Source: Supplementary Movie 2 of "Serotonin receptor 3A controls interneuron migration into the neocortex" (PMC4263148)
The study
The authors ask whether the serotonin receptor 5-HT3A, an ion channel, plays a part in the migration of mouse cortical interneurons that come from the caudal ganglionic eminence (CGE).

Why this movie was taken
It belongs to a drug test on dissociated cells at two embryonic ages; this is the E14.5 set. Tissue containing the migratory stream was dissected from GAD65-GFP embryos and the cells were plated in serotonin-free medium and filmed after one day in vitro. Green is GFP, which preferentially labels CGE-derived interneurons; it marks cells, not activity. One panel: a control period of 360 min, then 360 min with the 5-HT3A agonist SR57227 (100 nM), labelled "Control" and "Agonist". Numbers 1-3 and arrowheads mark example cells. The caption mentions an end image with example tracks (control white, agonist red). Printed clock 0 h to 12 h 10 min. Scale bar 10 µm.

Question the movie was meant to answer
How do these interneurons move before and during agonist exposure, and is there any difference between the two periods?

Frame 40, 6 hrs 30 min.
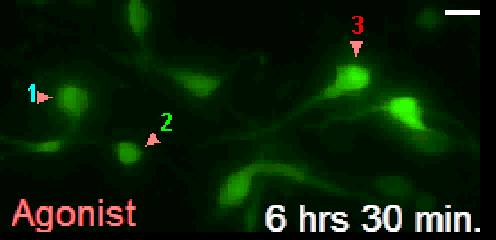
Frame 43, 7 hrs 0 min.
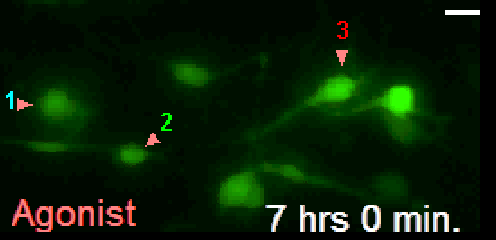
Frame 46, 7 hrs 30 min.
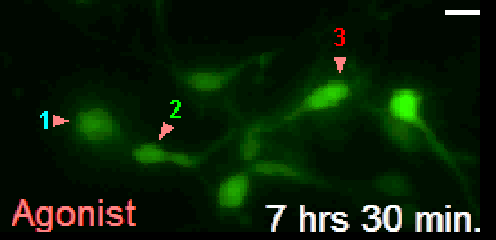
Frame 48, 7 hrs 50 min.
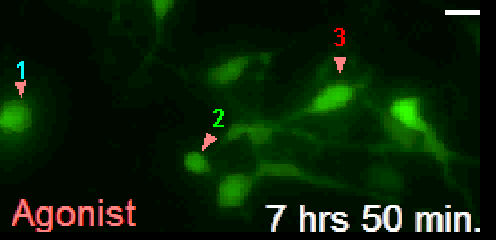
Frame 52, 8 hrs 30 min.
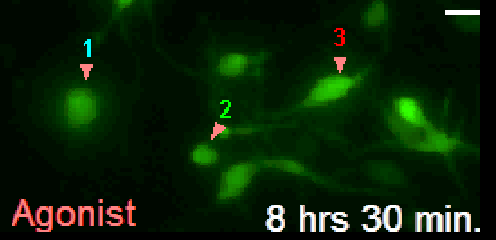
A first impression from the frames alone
Two interneurons that shared a strand move apart in opposite directions, including cell 1's largest leap. Seen: from about 6 h 30 to 7 h 10 a curved process from cell 1 and a strand from cell 2 meet at the same swelling. By 7 h 30 the two somata are only about 15-18 µm apart. Cell 2's process and swelling on the shared side disappear and a new one forms on its opposite side. In the next 20 min cell 1 moves more than 20 µm one way and cell 2 about 14 µm the other, while cell 3 and the lower cell hardly shift. That makes a stage or field shift unlikely. Known: contact repulsion occurs in some other migrating neurons, such as Cajal-Retzius cells. Inference: this could be contact-triggered repolarisation, or recoil when a shared adhesion lets go. The earlier notes described the two moves separately. If they are linked, one of the few steps that makes cell 1 look faster with agonist has a cause other than the drug. Cell 1 approaches again to about 24 µm near 10 h and retreats, but no contact is visible then.

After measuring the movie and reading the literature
Two touching neurons part; contact not shown causal
Once in one movie, two migrating brain interneurons whose strands had met or overlapped moved apart together, but one of them made an equally large leap later with no visible contact, so nothing here shows that they pushed each other away.

Cortical interneurons extend a leading process, jump the soma into it, and can reverse by retracting it and choosing another. The first reader saw two such cells, joined by a strand, part in opposite directions, and suggested contact repulsion or recoil. The decisive tests, many scored contacts, resolved membranes and cutting the strand, cannot be run here. This is one event in one pair; its cause is untested.

The separation is real. From 7 h 30 to 7 h 50 the soma distance rose from 18.6 to 53.4 µm. Cell 1 moved 4.5 then 18.3 µm left, cell 2 moved 7.5 then 5.7 µm right, while cells 3 and 4 moved under about 1 µm per frame. Cell 2's left strand vanished and a process with a swelling stood on its right. It is not drift, though one other neighbour also moved 6.6 µm right.

Several measurements weigh against contact as the cause. Bridging signal is present in frames 28-39, mostly before the agonist, without mutual separation, and is near halo level in frames 40-42, part of the period the reader cites. Separation of more than 5 µm in 20 min followed 2 of 16 windows with a bridge and 5 of 31 without. Cell 1 jumped 10 µm toward cell 2 when its strand first came near, and later leapt 24 µm away in 20 min with no bridge. Radial steps are uncorrelated (r = 0.10; mutual-separation score 5th of 48 shifts). In Movie 1, the one encounter followed led to passing and following, not retreat, and an isolated cell there changed the side of its process with no labelled contact.

Other measurements favour the reader. The only two windows of 47 in which both cells withdrew come straight after the closest approach and strongest bridge, with nearly opposite velocities, and one of two bridge episodes ended so. I therefore keep contact repulsion at about 20-25%, and coincidence of an ordinary reversal with a jump by an erratic, poorly focused cell at about 65%.

The event matters little for the drug question: without the big step cell 1's agonist mean is 4.02 instead of 4.40 µm per 10 min, against 2.96 in control, and the paper finds no population effect at this age (Fig. 2d; Supplementary Fig. 5b). The paper does not discuss contact. Reversal and back-and-forth movement of interneurons in culture are known; contact repulsion is proposed, and disputed, for Cajal-Retzius cells.

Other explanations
1. Contact-triggered repolarisation or repulsion (about 20-25%). For: timing after the closest approach (18 µm) and strongest bridge (43-48 at frames 44-45), opposite directions, 2 of 2 mutual-separation windows for this pair fall there. Against: 1 event; 12 earlier bridge frames (28-39) ended without mutual separation; an equal leap with no bridge; cell 1 stepped toward cell 2 when its strand first arrived (27 to 28); no mutual retreat in the one Movie 1 encounter. Cell 2's right process is present while the bridge is still strong, which fits either reading.

2. Elastic recoil on release (about 5%). Against: cell 1's 18 µm step is in the interval after the bridge has faded to 7; cell 2 extends a process before moving. At 10 min per frame, release itself is not resolved, so this is weak evidence.

3. Drift, splice or focus artefact (under 5%) for the movement. Against: opposite motion, still neighbours, continuous clock. Focus does matter for the contact: cell 1 is blurred throughout (half-width 12-20 px), so crossing at different depths cannot be told from touching.

4. Cell 2 is drawn by processes of its right-hand neighbours, into which its new process runs; untested and compatible with the best explanation.

Drug point: without the frame 47 step cell 1's agonist mean is 4.02 µm/10 min, without frames 46-47 it is 4.00, without 46-47 and 62-63 it is 3.51; all steps 4.40, control 2.96. For this one cell the event explains only part of the rise, and the paper reports no agonist effect at E14.5.

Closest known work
Nearest opened: PMC4522564 (passages): MGE interneurons on N-cadherin or laminin often reverse direction; on laminin they adhere and move back and forth along each other. Same: dissociated-type culture on laminin, reversals, contacts. Differs: MGE cells, adhesion rather than repulsion.

PMC4396449 (review, passages): interneurons invert polarity, the old leading process retracting. Same as cell 2; no contact trigger in the passages read.

PMC10695954 (passages): a new branch from the soma or swelling becomes the leader and the old one retracts. Same morphology; cilium signalling, not contact.

PMC9150848 (passage): cites Villar-Cervino 2013 for contact repulsion in Cajal-Retzius cells and says its own data did not show it. Different cell type; the 2013 paper (PMC3569744) could not be opened.

PMC9642031 (passages): PCDH19 in interneuron migration; no repulsion assay in the passages read. PMC3236753 (abstract only): multidirectional interneuron migration.

Left as new: only the coincidence of a reversal and a jump in one pair, which is not evidence for a new behaviour.

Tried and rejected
Whole-frame drift registration failed on a library argument and was not rerun; still neighbours were used instead. Circular-shift test: no convincing coupling, but with one event it has little power. Bridge-conditioned separation: no excess after bridges. All-pairs screen: cells 2 and 4 are under 22 µm apart in 32 windows with no mutual separation, but cell 4 is nearly stationary, so this is a weak control. The measures do find visible cases: the separation at 46-48, the approach at 26-28, and the visible strand at frames 44-45. Cell 1's halo sets a bridge floor of about 8-15, so weak contacts cannot be judged. Movie 1 tracking is approximate while the somata are merged. Eight searches found no paper on contact repulsion between cortical interneurons; that is not proof of absence.

